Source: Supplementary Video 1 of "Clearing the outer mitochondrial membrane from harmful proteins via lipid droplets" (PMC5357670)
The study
The authors use budding yeast (Saccharomyces cerevisiae) and mammalian liver cells to study how certain pro- and anti-apoptotic proteins, including BAX, are distributed between mitochondria and lipid droplets, using fluorescent fusion proteins.

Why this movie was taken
The text cites it where full-length mouse BAX fused to RFP is expressed in yeast strain BY4741 carrying a plasmid for Erg6-GFP. Erg6p is the lipid droplet marker in this experiment. The frames show one panel of many yeast cells in green only, so green is most likely Erg6-GFP; no red channel is visible. The file has no detailed caption, so the exact strain and marker are inferred from the text. The first and last frames differ greatly in brightness, and it is not stated whether exposure, focus or field was changed. Many of the 396 frames are repeats (about 112 distinct). Frame interval, total time, microscope and scale are not given.

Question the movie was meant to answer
Where in the cells is the green signal, and does its position change over time?

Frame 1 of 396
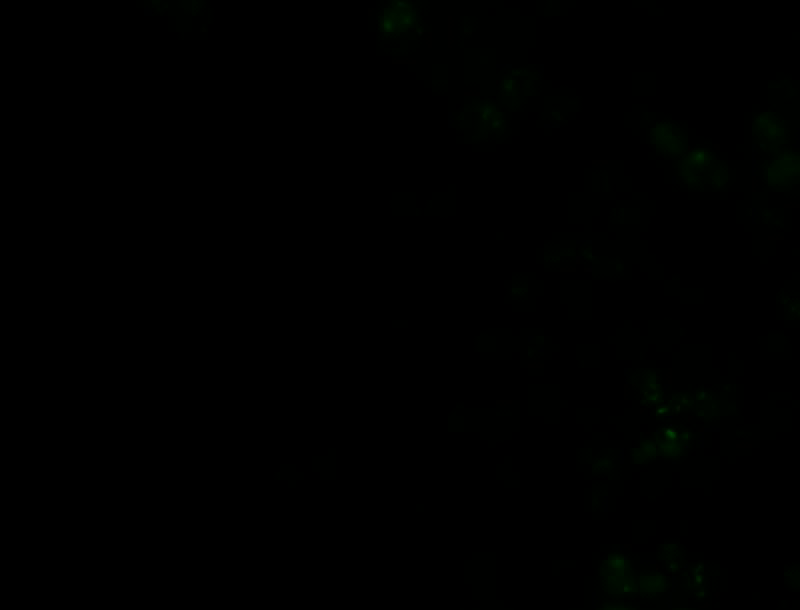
These budding yeast cells store neutral lipid in droplets, each a core of triacylglycerol and steryl esters wrapped in a single phospholipid layer. Droplets form from the endoplasmic reticulum and stay closely tied to it. Erg6, a sterol methyltransferase of ergosterol synthesis, concentrates on the droplet surface, so Erg6-GFP, most likely the signal here, marks droplets; in other work, some Erg6 also sits in the ER, especially when droplets are scarce. The cells should also carry mouse BAX-RFP. Yeast has no close BAX counterpart, and BAX expressed there is known to insert into mitochondria and impair growth. The experiment asks whether BAX also associates with droplets, but without the red channel this movie can only show where droplets are and whether they move.

At the start, Erg6-GFP already gathers at discrete sites: several cells, notably in the lower clusters, hold one or more bright puncta, as expected for droplets. Other cells, including the bright adjoining pair, glow more broadly around a brighter spot, perhaps from ER-localised Erg6 or blurred, out-of-focus droplets. Neighbours differ widely in signal, probably reflecting variable plasmid copy number, though focal depth could contribute. The overall dimness may be an exposure or focus effect, so it does not establish low Erg6 abundance.

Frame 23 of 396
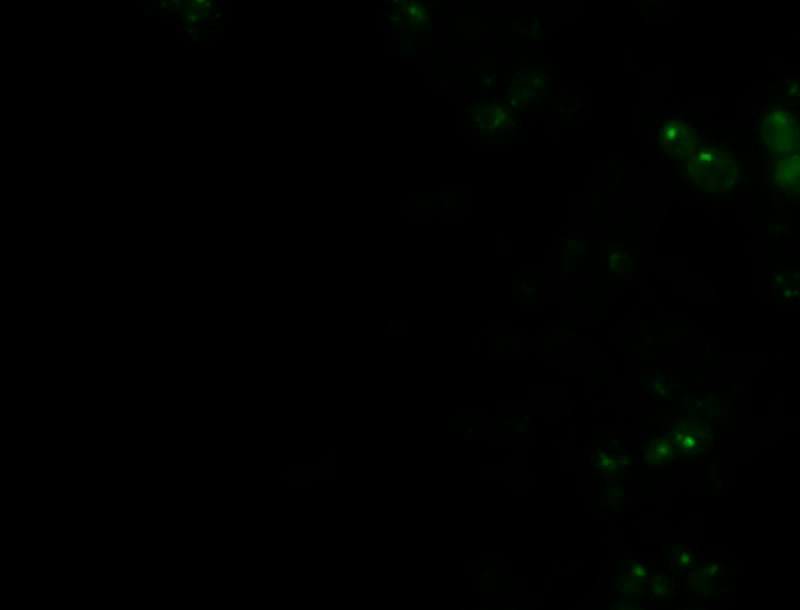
Erg6-GFP now resolves into two pools: compact bodies, most likely droplets or tight droplet clusters, and a fainter pool through the rest of some cells. Each cell of the bright adjoining pair holds one large body near its edge. Its glow persists around that body, so out-of-focus blur alone no longer explains it well; ER-localised or excess Erg6 is plausible. In the upper cluster, one cell carries signal around a dark centre, perhaps droplets or ER bordering the nucleus or vacuole, but no marker identifies it.

Several lower cells now show one or two dominant spots where smaller puncta stood out before. Droplet fusion could do that, but so many cells sharpened or brightened together, while some neighbouring puncta faded, that a shift in focal plane is likelier, perhaps with an exposure change. Focal depth therefore probably contributes to the cell-to-cell differences. The later part of the interval shows no visible change, but repeated frames mean this cannot establish that droplets are immobile.

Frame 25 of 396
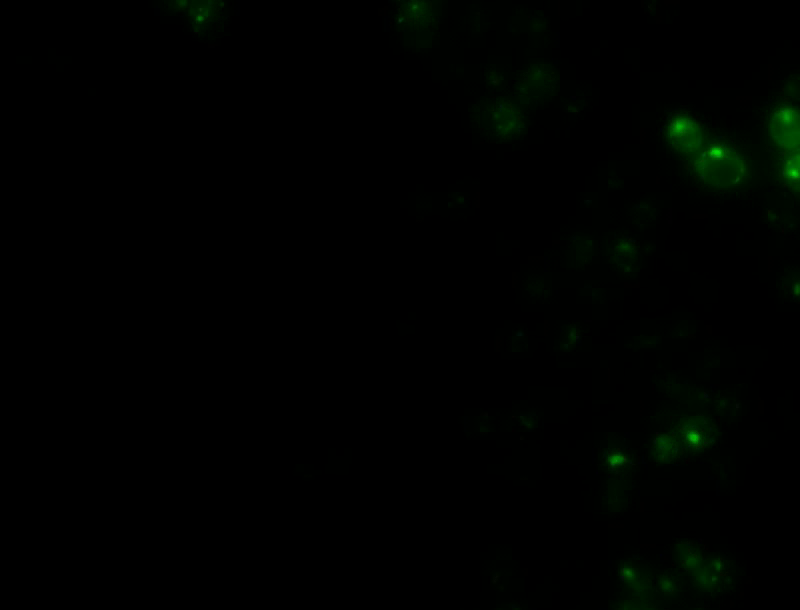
The larger cell of the bright adjoining pair now reveals where its dispersed Erg6-GFP lies: it forms a thin rim around a darker interior, with a small brighter patch at the edge away from its neighbour. The rim fits cortical ER, the sheet beneath the plasma membrane, although thin cytoplasm pressed outward by a large vacuole could look similar. The dark interior is probably that vacuole. Its main droplet body stays at the same edge, so the two pools coexist.

Elsewhere the changes run in opposite directions. One bottom cell again shows several puncta, while a cell above shows its signal as one compact spot; the dark-centred cell in the upper cluster now holds scattered puncta. Each image is held for 12 frames, so these two frames span one step of unknown length, and droplets could have had time to move. A new focal plane, perhaps with changed exposure, explains so many cells changing together more simply, but real redistribution is not excluded. The returning puncta weaken droplet fusion as the explanation for the earlier dominant spots.

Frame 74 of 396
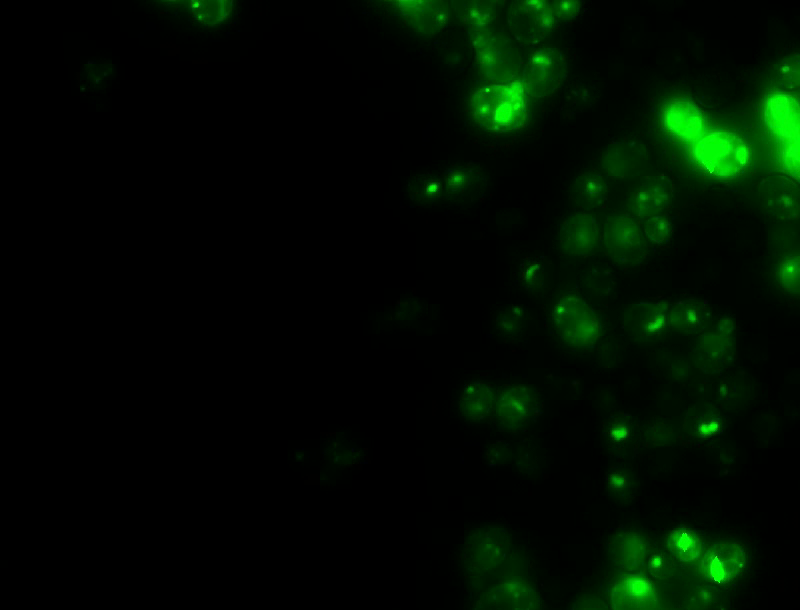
Erg6-GFP signal rises in almost every labelled cell over this interval, about sevenfold for the field, in steps of similar proportion until the last, which is smaller. Bright and dim clusters rise together. Cells building up Erg6-GFP could do this, as could increasing exposure; because the rise is so widely shared, and the brightest cells saturate, the movie does not separate the two.

In the upper cluster, a small bright lobe appears at the edge of the bright cell, against its neighbour, where no protrusion was visible before. It is probably an emerging bud, which would mean that these cells are alive and that the images are minutes rather than seconds apart.

Many once-dim cells now show both pools: compact bodies within a faint cell-wide glow, some with a thin peripheral rim suggesting cortical ER. Several cells hold a curved or bar-shaped body, perhaps droplets packed against the nucleus or vacuole, or dense ER. In the larger bright cell, puncta appear along the rim, and a dark interior, perhaps its vacuole, persists before the body opposite its neighbour becomes prominent. Growth or clustering of droplets could explain this, but a midway blur and saturation obscure sizes, so fusion remains unproven.

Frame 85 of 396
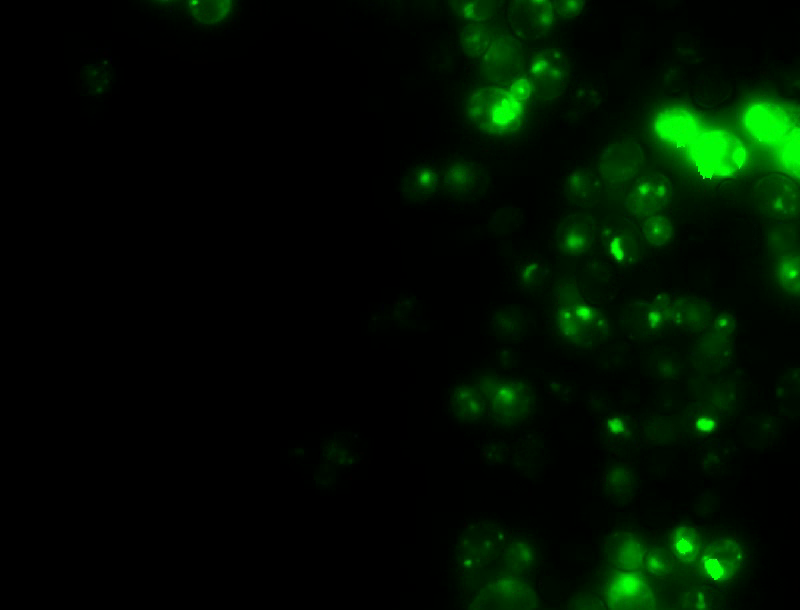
The bright upper-cluster mother is growing a bud: the small lobe at its edge becomes a distinct rounded cell, already nearly half the mother's width, that carries Erg6-GFP and one faint punctum. Sharper focus alone would not create an outline absent from earlier views. Budding shows that the mother was alive and growing, and suggests that minutes pass between successive images.

Erg6-GFP-marked bodies also change position or depth within individual cells, all in one step after a stretch of repeated frames. In the middle cluster, a cell with only a hazy glow now holds an intense, elongated, irregular body, perhaps droplets packed together or dense ER brought into the focal plane. Nearby cells resolve into several puncta, whereas a lower cell's compact spot spreads into haze and another's two-lobed body becomes a single spot. A nearby crescent-shaped body barely changes, so a uniform focal shift alone fits less well; droplet movement, cell tilting or differences in cell height may contribute. Several cells have also shifted slightly.

The overall signal rises by only about a tenth, so the earlier steep increase is slowing. A hazy cell can still turn intense in one step, so single-cell brightening need not mean new Erg6-GFP.

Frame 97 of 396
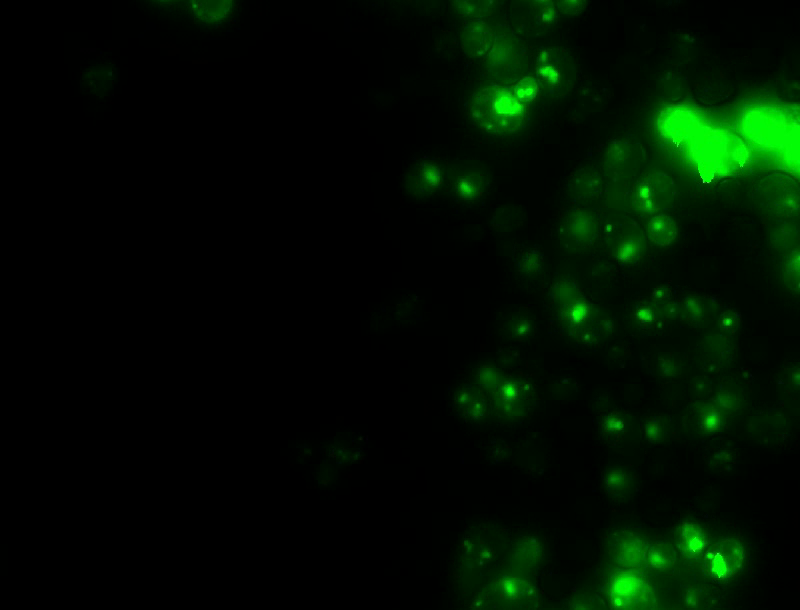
Erg6-GFP-marked bodies are repositioned inside many cells, again in one step after a stretch of apparently repeated frames, so their speed cannot be judged. In the middle cluster, the elongated, irregular body gives way to a softer, compact one near the cell edge, while a punctum on the opposite side becomes clearer. Next to it, two puncta that lay side by side now lie one above the other. A focal change alone would not readily rotate such a pair; droplet movement or the cell rolling fits better, although different droplets could have come into view.

The probable bud beside the bright upper-cluster cell now contains two closely spaced bodies, consistent with droplets inherited from the mother or formed in the bud's ER; no transfer is visible. The earlier crescent has become a hazy spot, while the hazy member of a separate pair gains a compact body. These opposite changes favour rearrangement or depth differences over general Erg6-GFP accumulation.

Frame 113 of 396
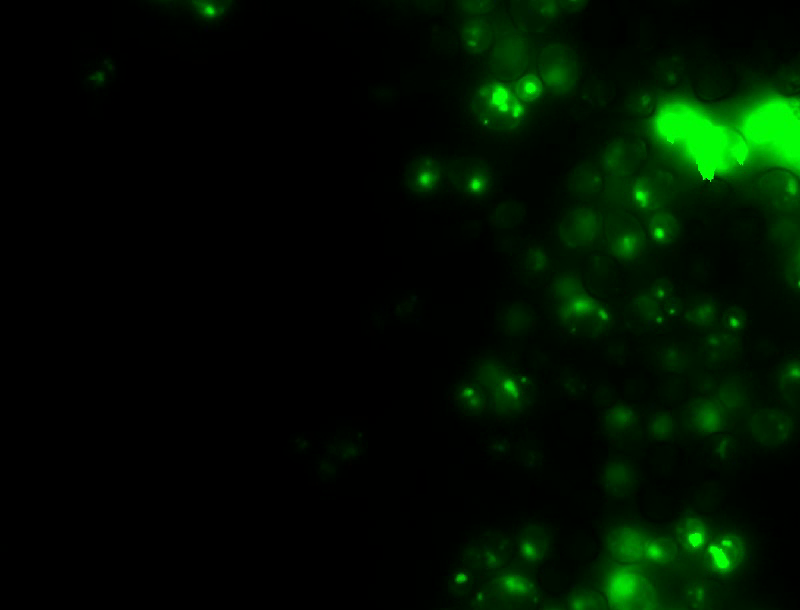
Erg6-GFP-marked bodies are rearranged or change depth in one step, with no visible change before or after it, while the bud beside the bright upper-cluster mother keeps growing: it is wider than two images ago. Inside it, two close bodies are replaced by one round body. Droplet fusion could do this, but so could one droplet passing behind the other as the bud grows or turns; no merging intermediate is visible. The mother's large body meanwhile resolves into several lumps, suggesting that it was at least partly a droplet cluster rather than one giant droplet.

An adjacent cell loses its intense, lobed body to haze, and several neighbouring lower cells blur together, whereas both members of the separate pair show more compact spots. Such local groupings fit cells lying at different heights or tilting, probably with a focal change, better than simultaneous droplet breakdown. Since cells are growing between images, droplets probably also have time to move, but independent transport is not shown. Several cells also shift slightly, so whole-cell movement may carry droplets along. The dispersed Erg6-GFP pool persists.

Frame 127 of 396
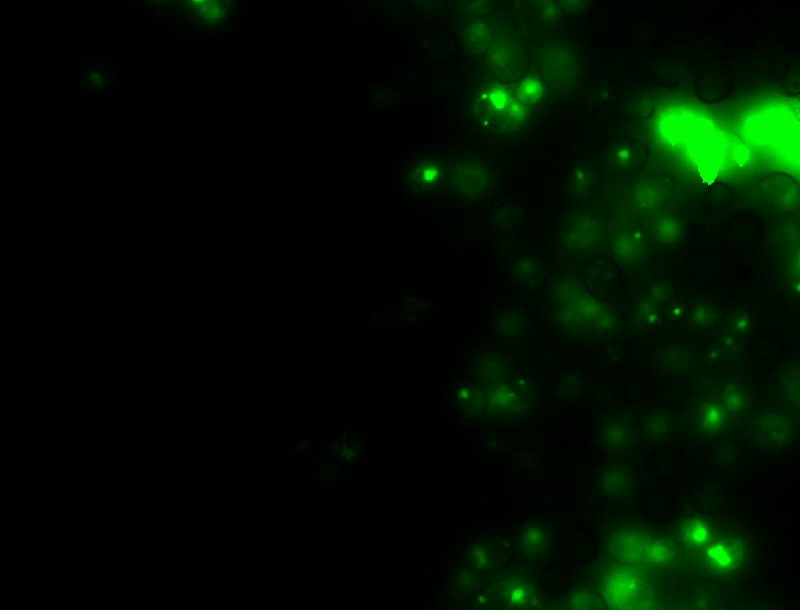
Erg6-GFP-marked droplets appear to occupy different depths within single cells, and another single step, with no visible change before or after it, brings a different set into view. In the middle cluster, three neighbouring cells lose their compact bodies to haze, yet one of them now shows a sharp small punctum inside that haze. Its main body is therefore probably out of focus rather than dispersed: a yeast cell is several micrometres deep, more than a high-power objective keeps sharp at once. A large cell below also loses its distinct bodies to haze, while a previously hazy cell above gains a clear spot.

The separate pair diverges: one member's body intensifies while the other's gives way to a diffuse glow. An exposure change cannot do that, but movement, tilting or height differences can. The bright upper-cluster mother keeps its main body and shows crisp puncta near its edge, perhaps droplets beside cortical ER, while its bud's body blurs. No droplet can be followed across the step, so neither transport nor fusion is established.

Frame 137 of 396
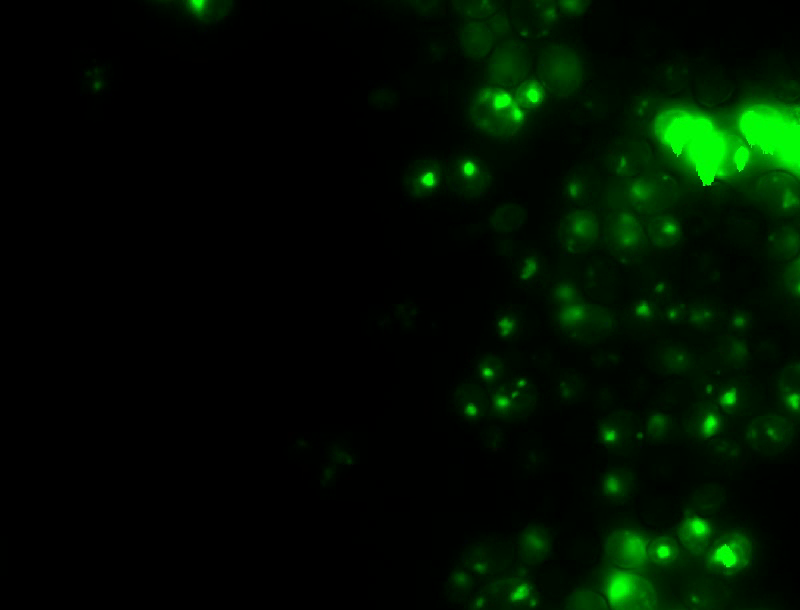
Erg6-GFP-marked droplets in many cells probably persisted through the previous hazy phase, because compact bodies return in one step and then show no visible change. The three neighbours in the middle cluster regain brighter bodies, the hazy member of the separate pair again has a crisp spot, and the bud beside the upper-cluster mother sharpens. A focal shift explains this better than droplets dispersing and re-forming together. Two small cells beside the middle cluster now hold lobed bodies, probably tightly packed droplets.

Other changes run the opposite way: the mother loses its crisp peripheral puncta and several lower puncta fade, as expected if droplets lie at different depths.

Several upper cells have clearer outlines but only an even glow, so their dispersed signal is not simply blurred droplets. ER-localised Erg6-GFP, GFP in the vacuole or autofluorescence of dying cells could each contribute. The bright pair's pointed shapes probably reflect detector saturation, so droplet size cannot be read there.

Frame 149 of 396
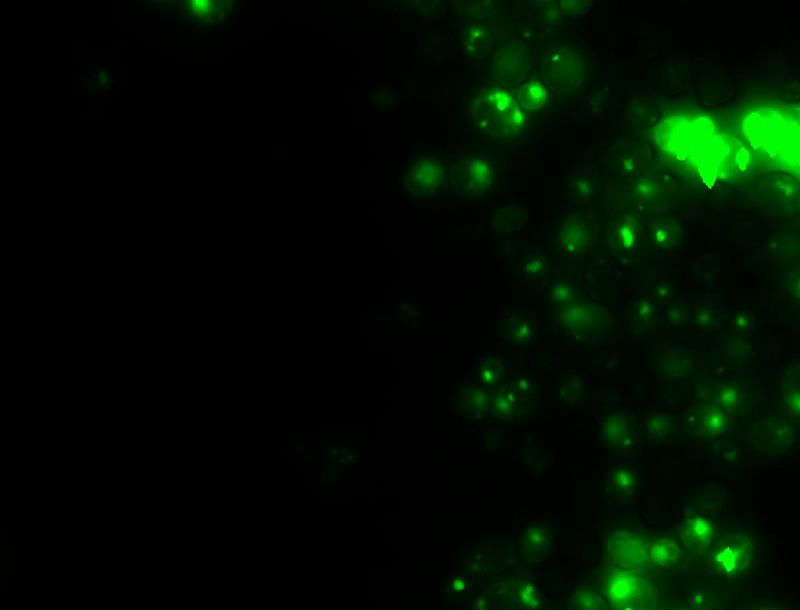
Erg6-GFP-marked droplets also exist in at least two of the upper cells that previously showed only an even glow: in one step, one reveals several puncta and a larger one a single small punctum near its edge. This weakens my suggestion that autofluorescence of dying cells explains them. The glow remains around the larger cell's punctum, so dispersed signal and droplets coexist there, while the cell between them stays even.

In the middle cluster, one cell's two soft patches give way to an intense, elongated body, probably packed droplets or dense ER, and its neighbour's body sharpens. The third cell's main body blurs, but a small punctum sharpens at its edge. Both members of the separate pair turn hazier, and the upper-cluster mother regains peripheral puncta as its bud blurs. Such exchange fits droplets at different depths, with cell tilting or droplet movement possible. Nothing visibly rearranges before or after the step, so no droplet path or fusion can be followed.

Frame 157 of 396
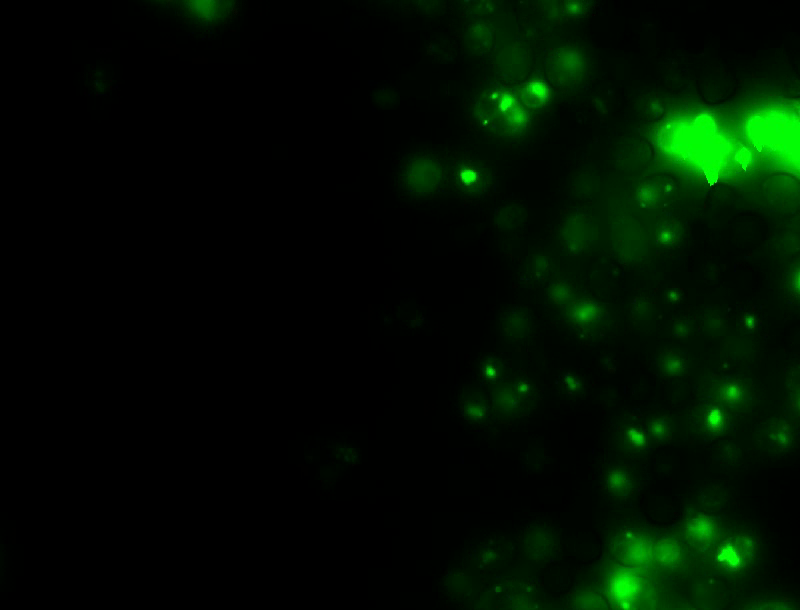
Erg6-GFP-marked droplets again exchange in and out of focus within cells, in one step after a stretch with no visible change. The clearest case is a lower-left cell of the middle cluster: one punctum stays put while its companions fade into haze. Cell rolling would be expected to move them all, so droplets at different depths, or independent movement of some, fit better there.

The middle-cluster cell with the intense, elongated body now shows only a faint, broad glow, while a neighbour keeps a softer spot. So large a loss suggests the body moved well out of focus, not that its lipid was consumed. Lower down, several hazy cells reveal compact or two-lobed bodies, probably clustered droplets. In the separate pair, one member loses its brighter patch to an even glow; the other's soft patch gives way to an intense body nearer its partner, so movement or tilting may contribute. No fusion or transport path is visible.

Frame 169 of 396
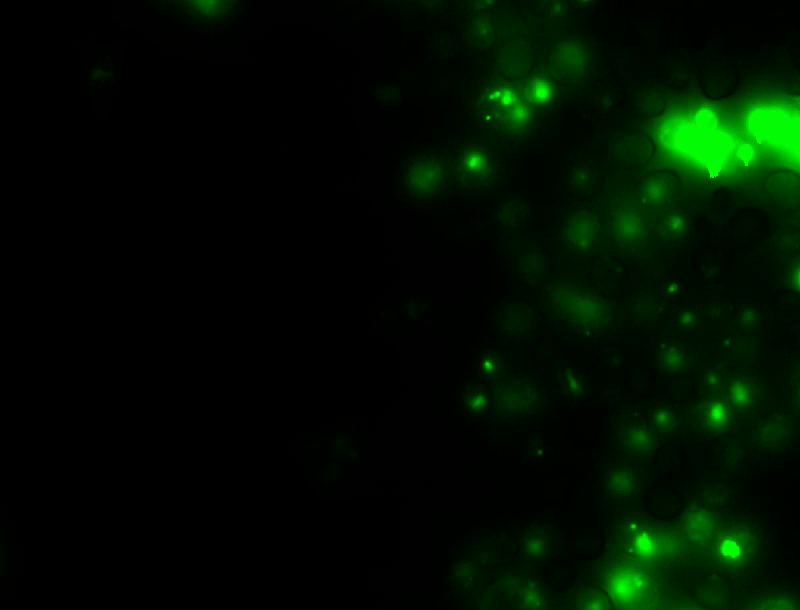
Erg6-GFP returns to a central body in the middle-cluster cell that had just lost its intense, elongated one: in one step after a stretch with no visible change, a soft central patch appears where there was only a faint, broad glow. The body was therefore probably out of focus or displaced, not consumed. The upper cell between its two neighbours still glows evenly and shows no such body. A middle-cluster neighbour nearer the bright pair does the opposite, losing several puncta to one soft patch.

Lower down, a lobed body becomes round and compact. Droplet fusion could do this, but so could a cluster seen from another angle or depth, and no merging intermediate is visible. Two adjacent soft bodies elsewhere give way to one broad, elongated haze, more likely defocus than droplet breakdown. The upper-cluster mother keeps distinct peripheral puncta while the separate pair's intense body softens. These opposite changes again fit depth differences, with some tilting or droplet movement possible.

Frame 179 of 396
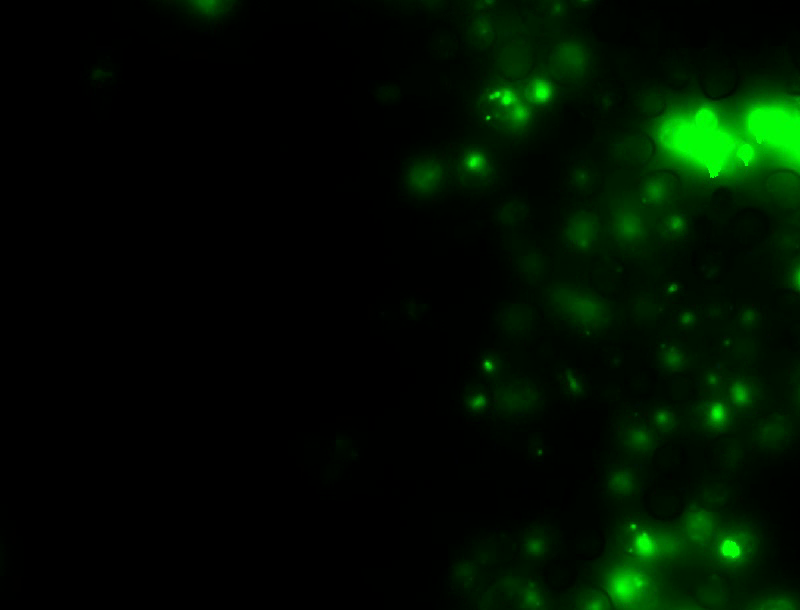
Erg6-GFP-marked droplets show no visible rearrangement over this interval: puncta, lobed bodies and hazy cells all keep their positions and relative brightness, including the upper-cluster mother's peripheral puncta. Lipid droplets in living yeast usually jostle at least slightly between exposures, so such complete stillness most likely reflects one repeated image. It is therefore not evidence that droplets are anchored, and it adds no support for or against transport or fusion.

The still view does show that some cells, seen as dark discs against their neighbours' glow beside the bright pair and in the lower group, hold little or no detectable Erg6-GFP. They probably express little or have lost the plasmid. Since Erg6-GFP is the only droplet marker here, their darkness does not mean they lack droplets.

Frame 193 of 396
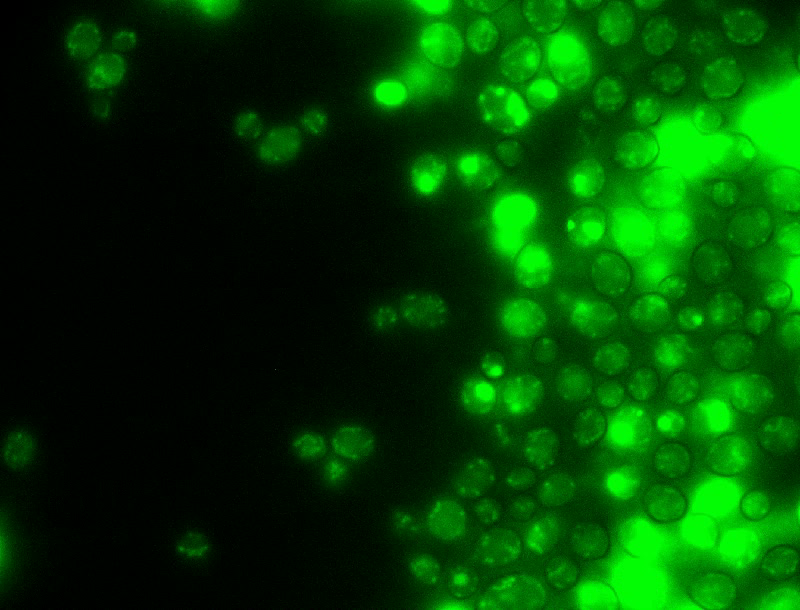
Weakly labelled cells also hold dispersed signal and small puncta, previously too faint to see: nearly every cell, including isolated ones at the sparse edge, now shows a dim interior with dots or short strings, many near its periphery. These fit Erg6-GFP on small droplets beside cortical ER, though mitochondrial autofluorescence could contribute in the dimmest cells. The same cells occupy the same places and background rises too, so a jump in exposure or display gain explains this better than sudden Erg6-GFP synthesis. This corrects my last note: the dark cells need not have lost the plasmid.

A few formerly dim cells become saturated while initially brighter neighbours brighten less, so exposure alone is insufficient; focus, tilting or a filter change could add to it. Before the jump, some hazy cells regained compact bodies in one step, again fitting depth changes. Saturation now hides droplets in the brightest cells, so no fusion or transport can be followed.

